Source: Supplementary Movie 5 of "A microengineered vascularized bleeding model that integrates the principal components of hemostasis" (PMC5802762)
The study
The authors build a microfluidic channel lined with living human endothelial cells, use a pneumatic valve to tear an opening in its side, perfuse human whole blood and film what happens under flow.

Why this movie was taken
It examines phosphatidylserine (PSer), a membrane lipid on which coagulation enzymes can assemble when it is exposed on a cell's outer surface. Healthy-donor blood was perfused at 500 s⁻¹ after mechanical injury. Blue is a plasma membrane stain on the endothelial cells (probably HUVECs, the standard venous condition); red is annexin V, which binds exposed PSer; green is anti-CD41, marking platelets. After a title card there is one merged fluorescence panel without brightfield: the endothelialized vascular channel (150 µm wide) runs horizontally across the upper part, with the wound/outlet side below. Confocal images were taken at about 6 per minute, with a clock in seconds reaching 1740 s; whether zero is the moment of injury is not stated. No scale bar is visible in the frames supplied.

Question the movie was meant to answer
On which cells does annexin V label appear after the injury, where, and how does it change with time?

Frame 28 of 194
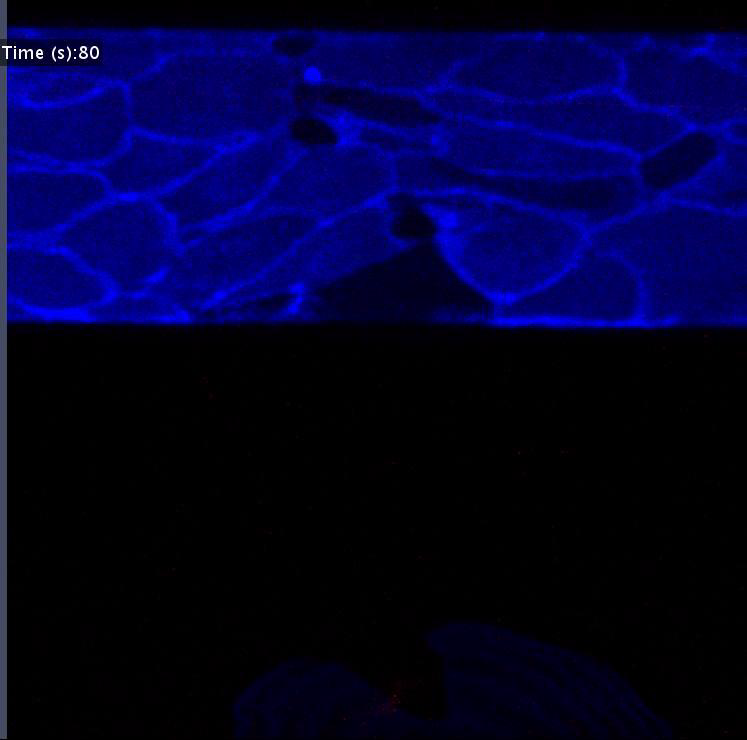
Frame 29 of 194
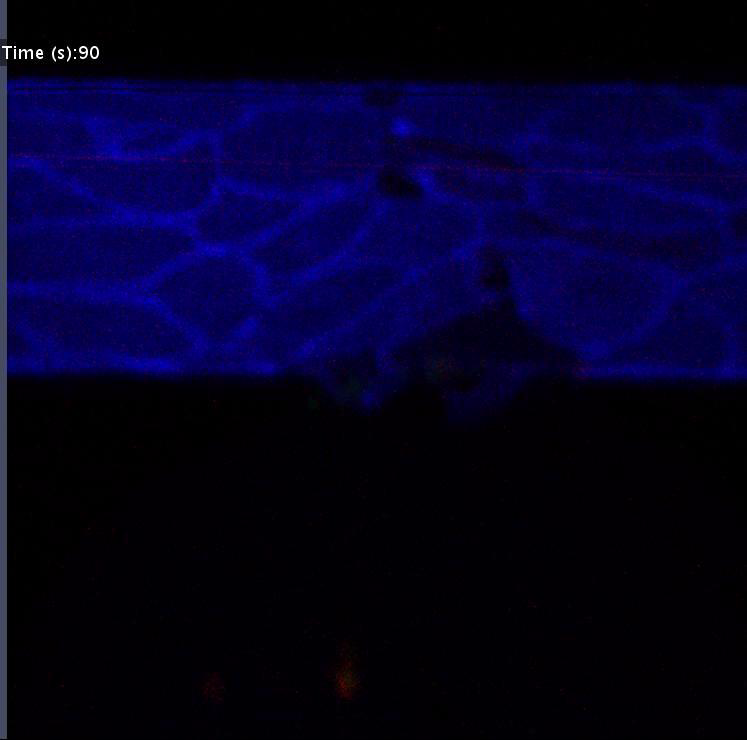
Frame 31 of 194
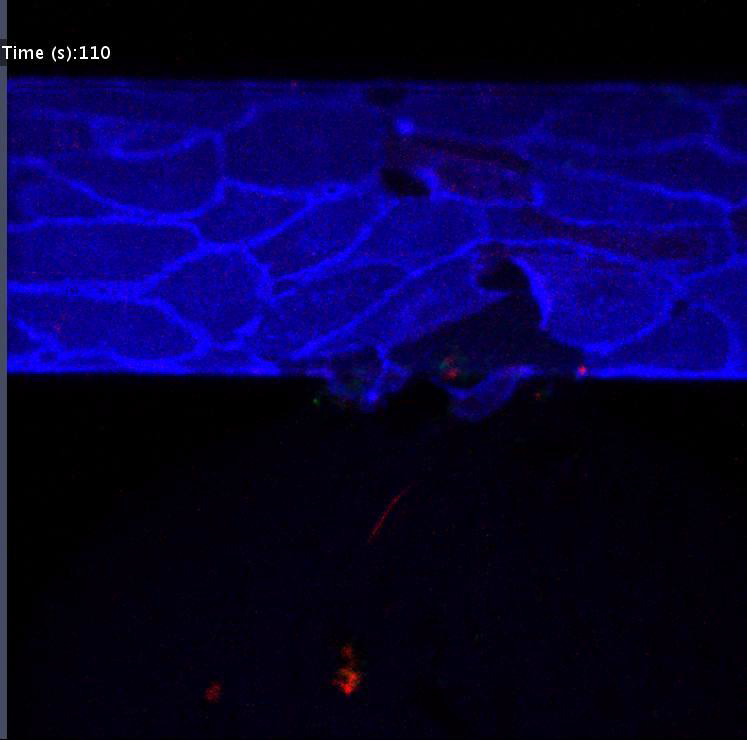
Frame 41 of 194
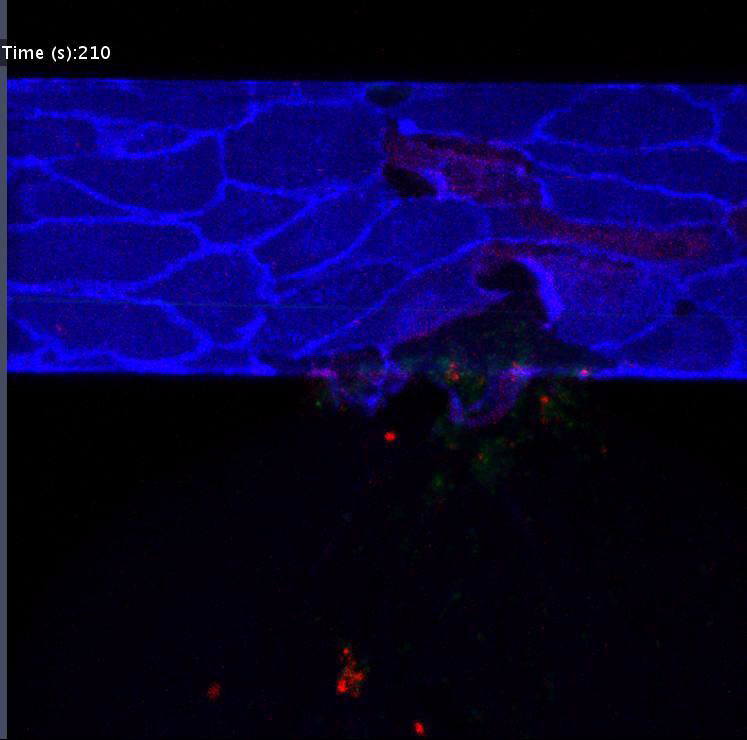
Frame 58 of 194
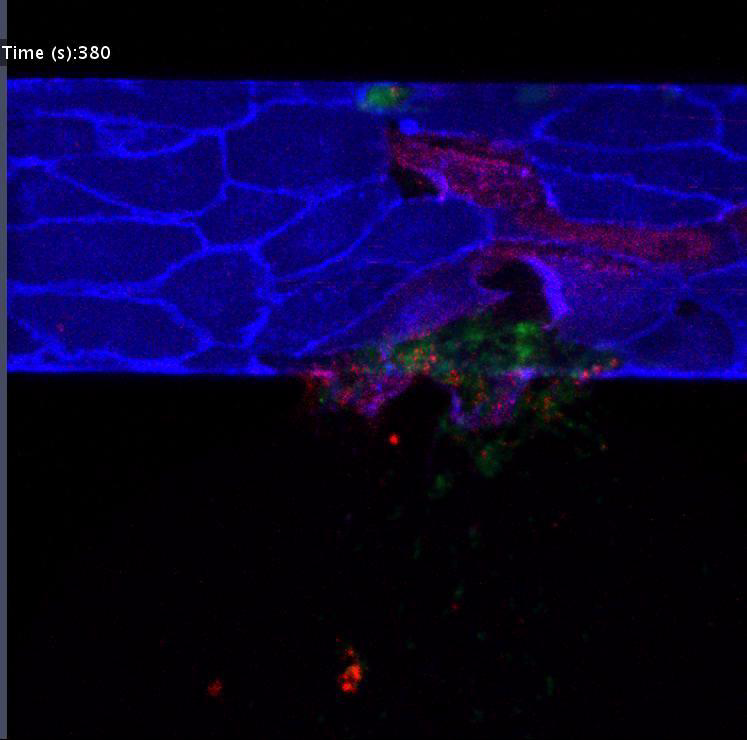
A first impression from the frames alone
A dark hole in the endothelium stays almost free of platelets for about 27 minutes. Seen: the oval hole appears with the tear, lacks membrane stain like the main gap, and has annexin V-positive cell edge beside it. It never fills with clear CD41, while the main gap starts to collect platelets soon after the tear and the older gap near the opposite wall collects a clump. Part of the main gap's apex also stays unlabelled to the end. Established: exposed subendothelial matrix normally captures platelets under flow. Inference: holes are not equally adhesive. Matrix may have been stripped with the cell, a thin unstained remnant may cover the hole, local shear may differ, or capture may need tissue factor, von Willebrand factor or outflow found only at the breach.

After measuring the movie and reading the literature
The "empty" cell-layer hole holds faint platelet label
In the one experiment that could be read, a small hole torn in a lab-grown vessel lining looked free of platelets in the combined-colour movie, but the separate platelet channel shows faint platelet label there within about two to three minutes of the tear, far weaker than at the bleeding opening or the opposite wall.

No test of cause could be run: there is no z-stack, matrix stain or local flow measurement, and only one hole of this type in one experiment. What follows is a description of that hole.

When the valve tears the endothelial layer, a second, smaller hole opens deep in the monolayer beside an injured cell. It is real and lasts to the end. In the separate-channel movie of the same run it covers about 155-166 square micrometres, roughly 20 by 11 micrometres.

The first reader saw no clear platelet label there. As a statement about bulk this is right: final mean CD41 is 4.5 grey levels in the hole, 83 in the main gap and 96 over the older opposite-wall gap. Read as empty, it is wrong. Movie 6 shows faint CD41 that reaches half of its final level at 220 s, 140 s after the tear frame, still climbs slowly later, and exceeds all 500 equal-shaped windows on intact endothelium. Annexin V points appear in the hole, one with raised CD41. The paper's own 30-minute panel shows red points and green haze there. The apex of the main gap also gains label, leaving its tip dark.

Several measurements limit this. The signal lies near the level where compression blanks or squares off blocks, fixed blocks could inflate the pattern's apparent stability, a few injured-cell pixels reach the same level, and some label crosses the hole's edge, so part may sit on the damaged cell.

Why the deposit stays thin is unknown. Closeness to the breach is tempting, because modelled shear gradient peaks at the opening, but the opposite-wall gap is farther away and brighter, which argues against a simple distance rule. That comparison is itself imperfect, since another bright wall deposit has no obvious gap beneath it. Stripped matrix, a thin remnant, small area and platelets outside the plane of a 50 micrometre deep channel all remain possible.

None of the four other movies gives an independent repeat: Movie 6 is the same run, and Movies 1, 3 and 8 cannot test it. Fig. 3a, another wound, shows patchy platelets with dark margins.

The paper already reports annexin-positive platelet events at denuded sites and platelet adhesion to collagen-coated channels without hemostasis. Another study reports platelets adhering to exposed collagen in small gaps without forming thrombi. What is left is one time course beside a bleeding tear: an ordinary, modest case. Z-stacks with vWF and collagen stains across many holes would be needed to learn why it stays thin.

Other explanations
1) Optical-section effect, with more platelets above or below this plane: about 10%. For: one plane in a 50 um deep channel. Against: the hole's cell edges and puncta are in the plane, and brightfield shows no evident mass there, though blood darkens it. 
2) CD41 is scatter, bleed-through or compression noise, so the hole is truly empty: about 8%. For: faint block-limited signal. Against: redder injured cell mean is 0.1-0.6 after the early streaks, windows on intact cells stay lower, and Fig. 4b, a still, shows green haze. 
3) Label sits mainly on the injured cell edge, leaving matrix bare: about 7%. For: spot past the oval's right edge. Against: puncta with raised green inside the outline. 
Causes that can coexist with the thin deposit, all untested: matrix stripped with the cell, thin unstained remnant, small area, local shear. The main gap's similar residual membrane signal speaks weakly against a special remnant. 
The opposite-wall comparison is imperfect: a second bright deposit (x about 520-555) has no obvious stain gap beneath it, so wall clumps may not reflect gap capture.

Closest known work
PMC5802762 (source, opened): same experiment; reports PSer-positive platelet events at denuded sites and platelet adhesion on collagen channels without hemostasis. Differs: no hole-by-hole comparison. 
PMC6918119 (nearest other paper, opened in passages): platelets adhered to exposed collagen I through small gaps in engineered vessels without forming thrombi. Same: limited adhesion in small gaps. Differs: platelet-rich plasma, no torn bleeding opening. 
Left as new: one example, under whole-blood flow beside an actively bleeding tear, with a time course. 
Not opened, openings of abstracts only: PMC7390270 (model of platelet count, shear and wound size) and PMC7037340 (platelet deposition on collagen versus shear and coating).

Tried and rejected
"Platelet-free" from the merged movie: rejected after reading the separate CD41 channel. "Closeness to the breach decides growth": weakened, because the farther opposite-wall gap is brightest. "Early deposit that then stops": narrowed, since the oval mean still climbs from 3.3 to 4.5. Registration of frames 26-28 to later frames gave large implausible shifts, so measurements start at frame 29. A first full-size registration ran out of memory and was redone. Movies 1 and 8 red could not be separated from brightfield reliably. A late blue rise in the fixed oval outline is partly the adjacent cell edge moving in, so it was not read as new membrane. Not run: CD41 traces for the slit in the injured cell, which looks faintly labelled late.

